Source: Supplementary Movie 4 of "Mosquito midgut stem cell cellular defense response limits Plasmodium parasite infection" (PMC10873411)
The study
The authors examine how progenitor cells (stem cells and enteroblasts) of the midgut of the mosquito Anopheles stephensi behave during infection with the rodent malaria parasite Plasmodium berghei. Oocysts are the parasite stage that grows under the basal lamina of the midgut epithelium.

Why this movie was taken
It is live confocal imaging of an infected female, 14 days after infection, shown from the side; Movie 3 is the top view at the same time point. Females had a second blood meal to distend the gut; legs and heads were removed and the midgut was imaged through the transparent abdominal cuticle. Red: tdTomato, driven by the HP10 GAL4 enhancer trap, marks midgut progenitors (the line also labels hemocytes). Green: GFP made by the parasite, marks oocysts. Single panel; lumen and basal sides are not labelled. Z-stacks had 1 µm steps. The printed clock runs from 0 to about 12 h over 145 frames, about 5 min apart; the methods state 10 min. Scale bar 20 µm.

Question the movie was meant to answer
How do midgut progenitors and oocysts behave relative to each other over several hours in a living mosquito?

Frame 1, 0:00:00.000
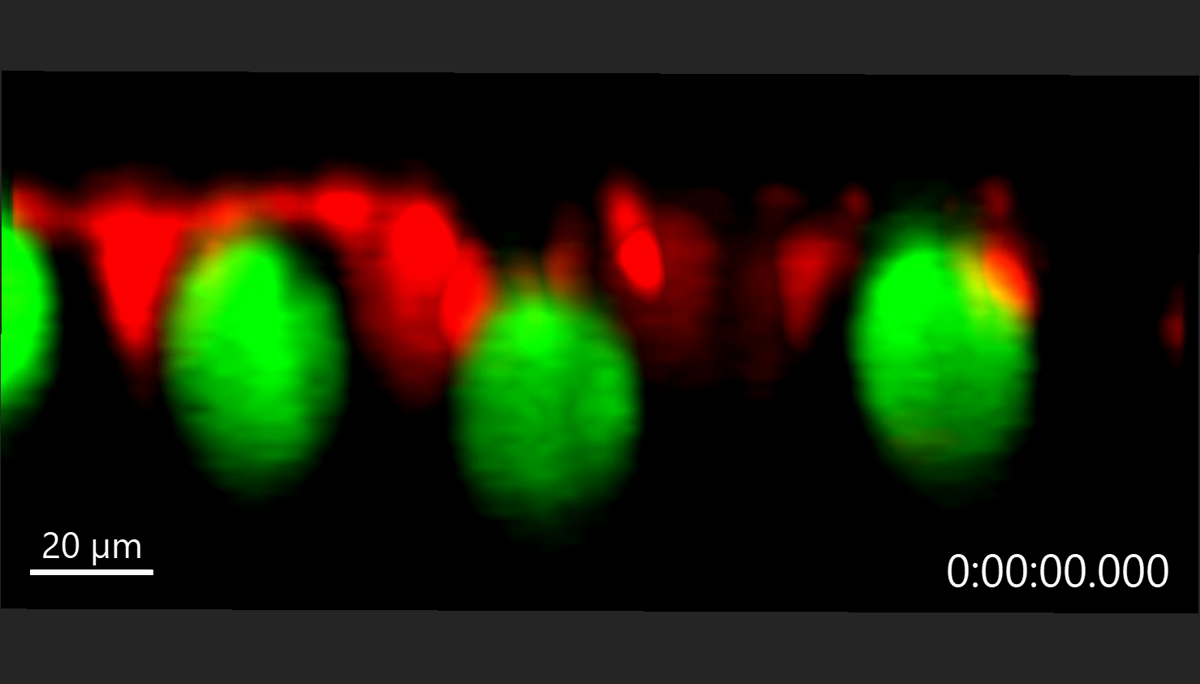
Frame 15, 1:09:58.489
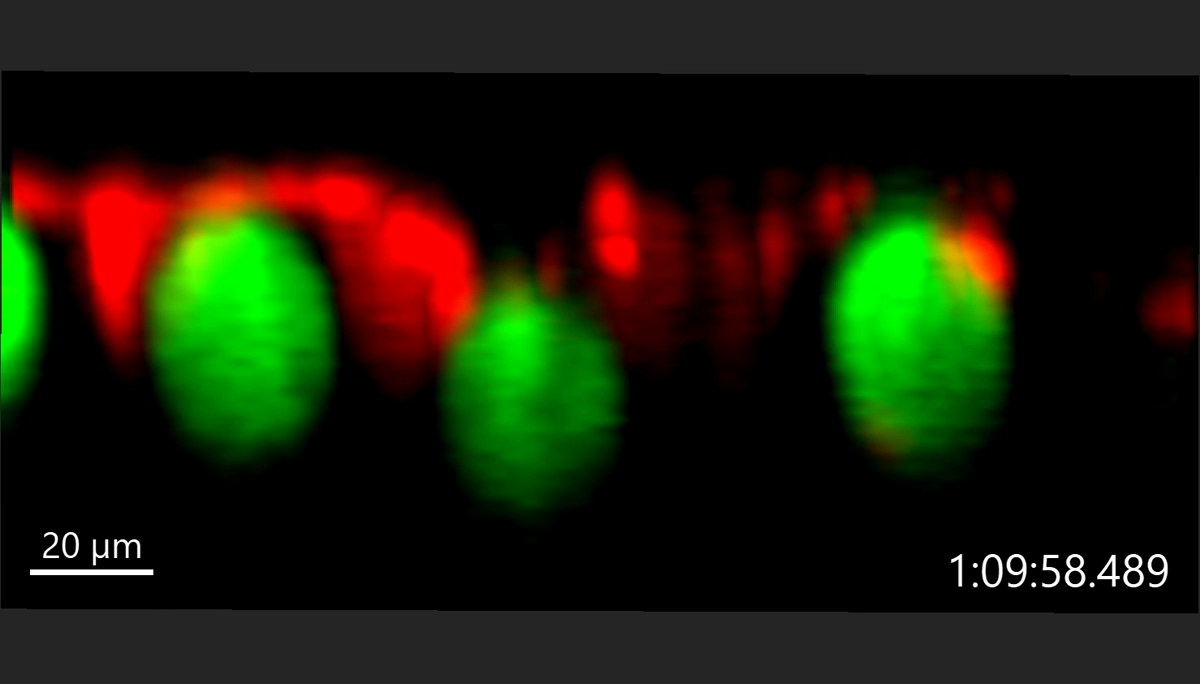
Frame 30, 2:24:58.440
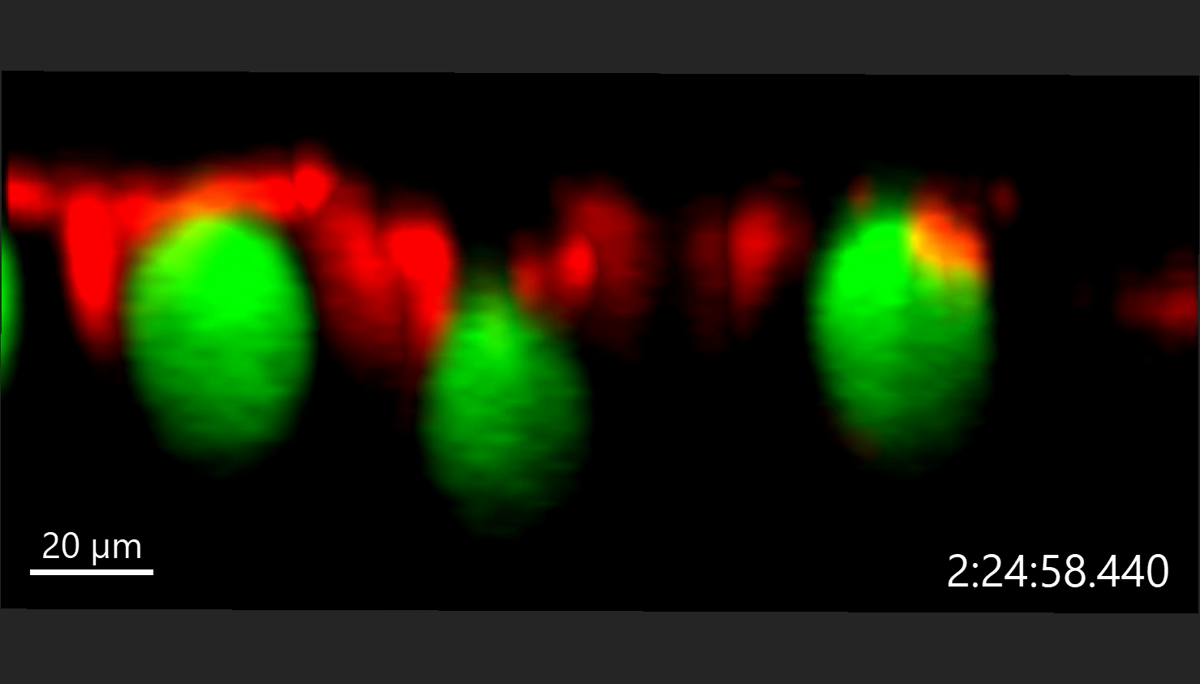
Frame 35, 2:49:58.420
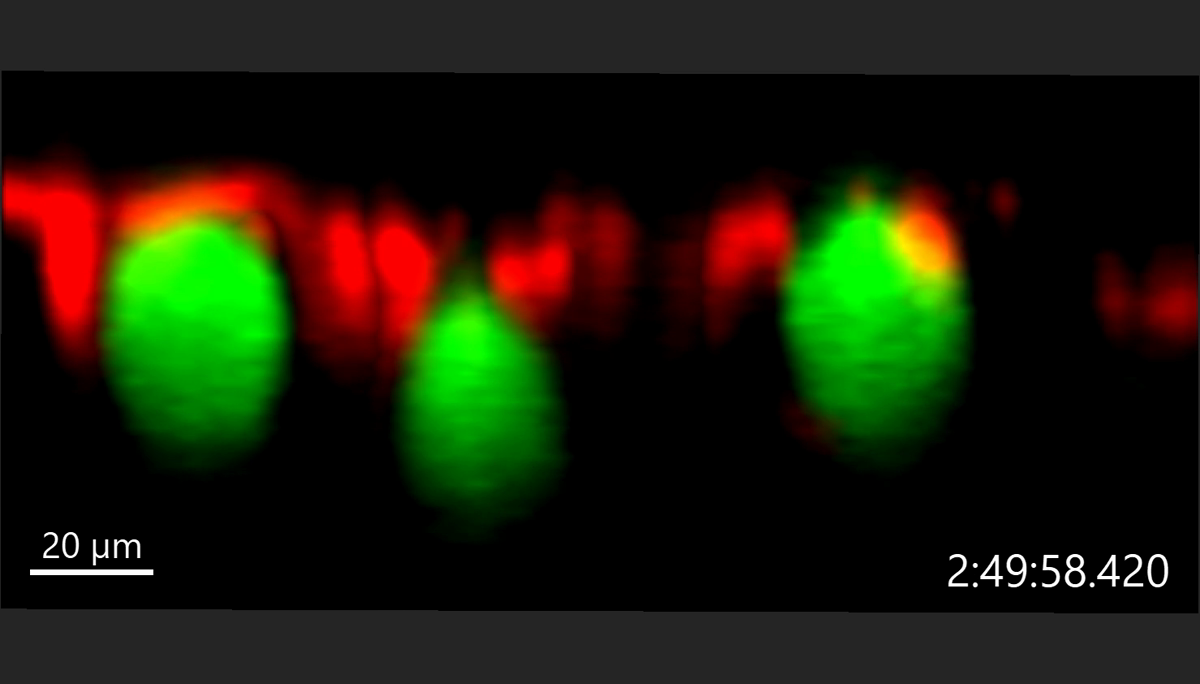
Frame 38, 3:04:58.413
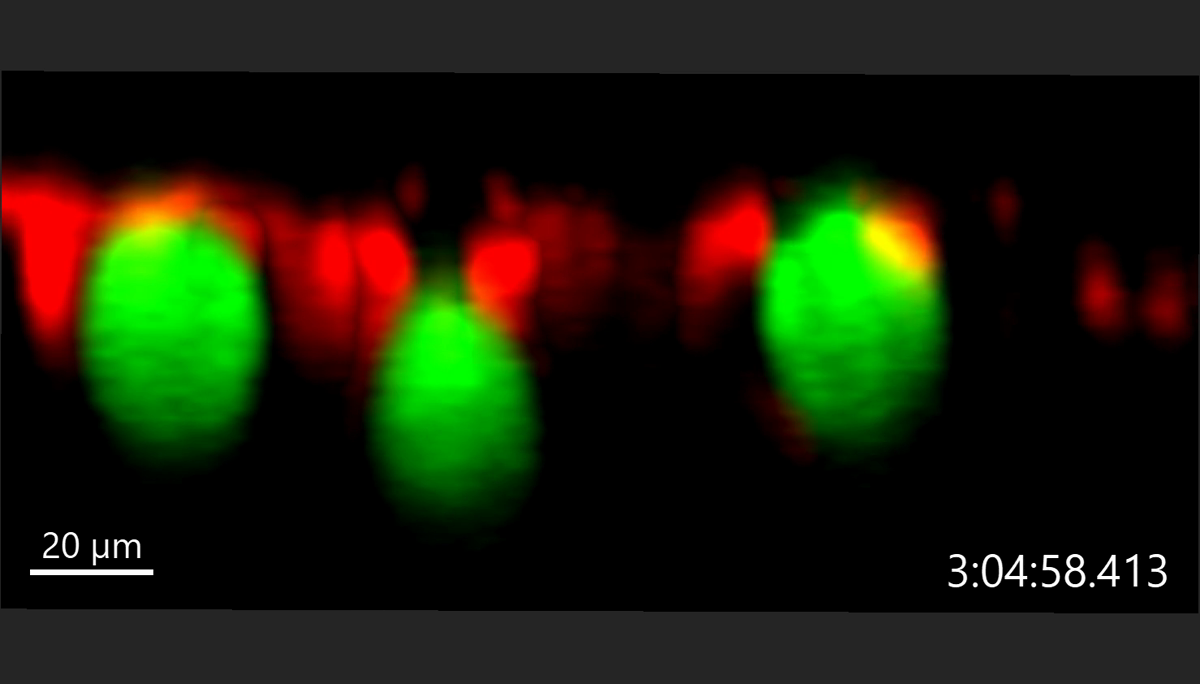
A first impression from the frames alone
A second oocyst may also have lost its GFP, out of view. Seen: in frames 1-30 the rim of a bright GFP-positive fourth oocyst shows next to the first oocyst. The tissue then slides and carries it out of view. By frames 116-132 the first oocyst is back at about its starting place, and in frames 124-132 slightly past it. The wedge-shaped progenitor between the two keeps its spacing to the first oocyst. The bright rim should therefore be visible again, but only tdTomato-positive cells and at most a trace of dim GFP (around frames 125-128) are there. Inference: this oocyst may have faded like the middle one, which would make two losses among four. It may instead have moved sideways or out of the section. The notes follow only one loss.

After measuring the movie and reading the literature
Edge oocyst fails to reappear; cause unresolved
One bright malaria cyst at the edge of the movie drifts out of view and is missing when its neighbour returns, which could mean that it lost its fluorescence or that it slipped outside the tilted, partly cut-away view, and the movies supplied cannot decide between these.

The test that would settle this, following the fourth oocyst in the uncropped stack, cannot be run: the top view's crop never contains it. What follows concerns 1 oocyst in 1 movie.

What is seen is solid. The fourth oocyst is bright at the left border, slides out with the tissue and is gone by frame 35. When the first oocyst returns to the same place, edge GFP is 0.5 instead of 114. A dim strip appears only around frames 124-134. Bleaching is excluded, since two neighbours stay bright, and the same measurement detects the known loss of the middle oocyst (499 to 8).

Why it is missing is not seen. The obvious rival is that it left the rendered volume. Movie 4 is turned about 25 degrees from Movie 3's axes and shows only a slab about 41 um deep (green match 0.98, against 0.54 for full depth). The tissue moved 17 um across that slab by frame 116 and 23 um by the end, so it did not truly return to its starting place. I first judged this the likeliest explanation.

Further tests went against that judgement. In a simulated slab, the first oocyst's measured depth shift with little stretch hides a neighbouring oocyst in only 1-6% of placements, and the largest shift in 14-23%. Escape otherwise needs it to separate from the first oocyst by about 69 px (11 um). None of 3 measurable neighbour pairs separated that far; the largest change, 81 px between middle and third, was an approach. The wedge cell beside it shifted by only 7 px at frames 124-128, although by 32 px at frame 112.

Evidence against fading also remains. It showed no change while visible, and only one other oocyst in the field was seen to fade. At frame 130 the dim strip has a rim slope 60-75% of the early one, as a clipped live oocyst might. Its abrupt left side suggests it may be a different object. The registration drifts by 7 px on held-out frames.

I therefore give GFP loss about 45%, escape from view about 42%, and leave the interpretation open. If it did fade, progenitor attack and natural capsule failure or sporozoite release cannot be told apart here.

The source paper reports a single loss at day 14, and Fig. 4B crops this oocyst out. At best this is one more example of the paper's own event. It is worth a check by anyone holding the raw stack, because two losses among four would change how often the event seems to occur.

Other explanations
(a) Still fluorescent but outside the rendered volume, about 42%. FOR: Movie 4 is turned about 25 degrees and shows only a slab about 41 um deep (green match r=0.98, full depth 0.54, optimum flat to 20-40 px); tissue moved 17 um across it by f116, 18 by f128, 23 by f145. Middle-third spacing changed by 81 px, 13 um, so spacing is not rigid, but that was approach, not separation. AGAINST: depth shift alone rarely suffices (above); about 69 px (11 um) of separation is needed, or about 43 px (7 um) if the trace is its rim, and the wedge shows only 7 px at f124-128 (32 px at f112).
(b) Natural sporozoite exit or capsule failure: a sub-case of GFP loss, not distinguishable here; mature-oocyst collapse by 14 dpi is known.
(c) Global bleaching, under 3%: neighbours stay bright.
(d) Late clipping or display change, about 5%: red is still drawn to x about 2.
(e) Same object as Movie 3's dim lower-left oocyst, under 3%: that one projects to u=260-292 and p about +300 early, behind the first oocyst and outside the slab, and was already dim at f1.
(f) The late trace may be a different object: its hard cut implies a depth well over 100 px from the early oocyst, if the left face is the oblique data face (inference).

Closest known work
Nearest: PMC10873411 (source, opened). Same: GFP loss of an oocyst over hours beside progenitors. Left as new: only a possible second loss in the same field, 1 oocyst, not seen happening.
PMC5262382 (opened, passages): sporozoite egress imaged in about 3% of 547 control oocysts over 16 h total; a different way to empty an oocyst.
PMC10721906 (opened, passages): capsule collapse over 80% by 14 dpi, coverslip pressure raised as possible cause; capsule GFP, not cytosolic GFP.
PMC5540282 (opened, passages): oocyst numbers fall day 2 to day 8 in An. gambiae; counts, not live tracking.
PMC7471008 (search result only): live ookinete invasion.
Searches showed none following loss of neighbouring oocysts live.

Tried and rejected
My first reading (escape from view about 60%) was weakened by later tests: slab simulation, wedge spacing and 0 of 3 neighbour pairs separating enough. Its probability is lowered to 42%.
Limits of the registration: fitted on the middle oocyst before f115 (rms 2.4 px), it is off by -7.3 px mean (rms 8.0) on 12 held-out frames 115-126. It predicts the first oocyst within 12 px and the third within about 14 px. Red gives a weaker slab match (r=0.74).
Movie 3 as a test: fourth oocyst projects about 270 px beyond its left crop edge, so not scorable. Movie 3's rim brightness is not diagnostic: a surviving oocyst's rim also softened by about half. The circle fit for the lower-left oocyst failed at f30-60 (false fit after it left) and its radius varies (73-125 px), so that pair is imprecise. Middle-oocyst tracking after f126 was not used. The simulation assumes a uniform prior depth and a sphere. Scale bars disagree (oocyst about 37 um in Movie 3, 30 um in Movie 4), so um values carry about 20% error.

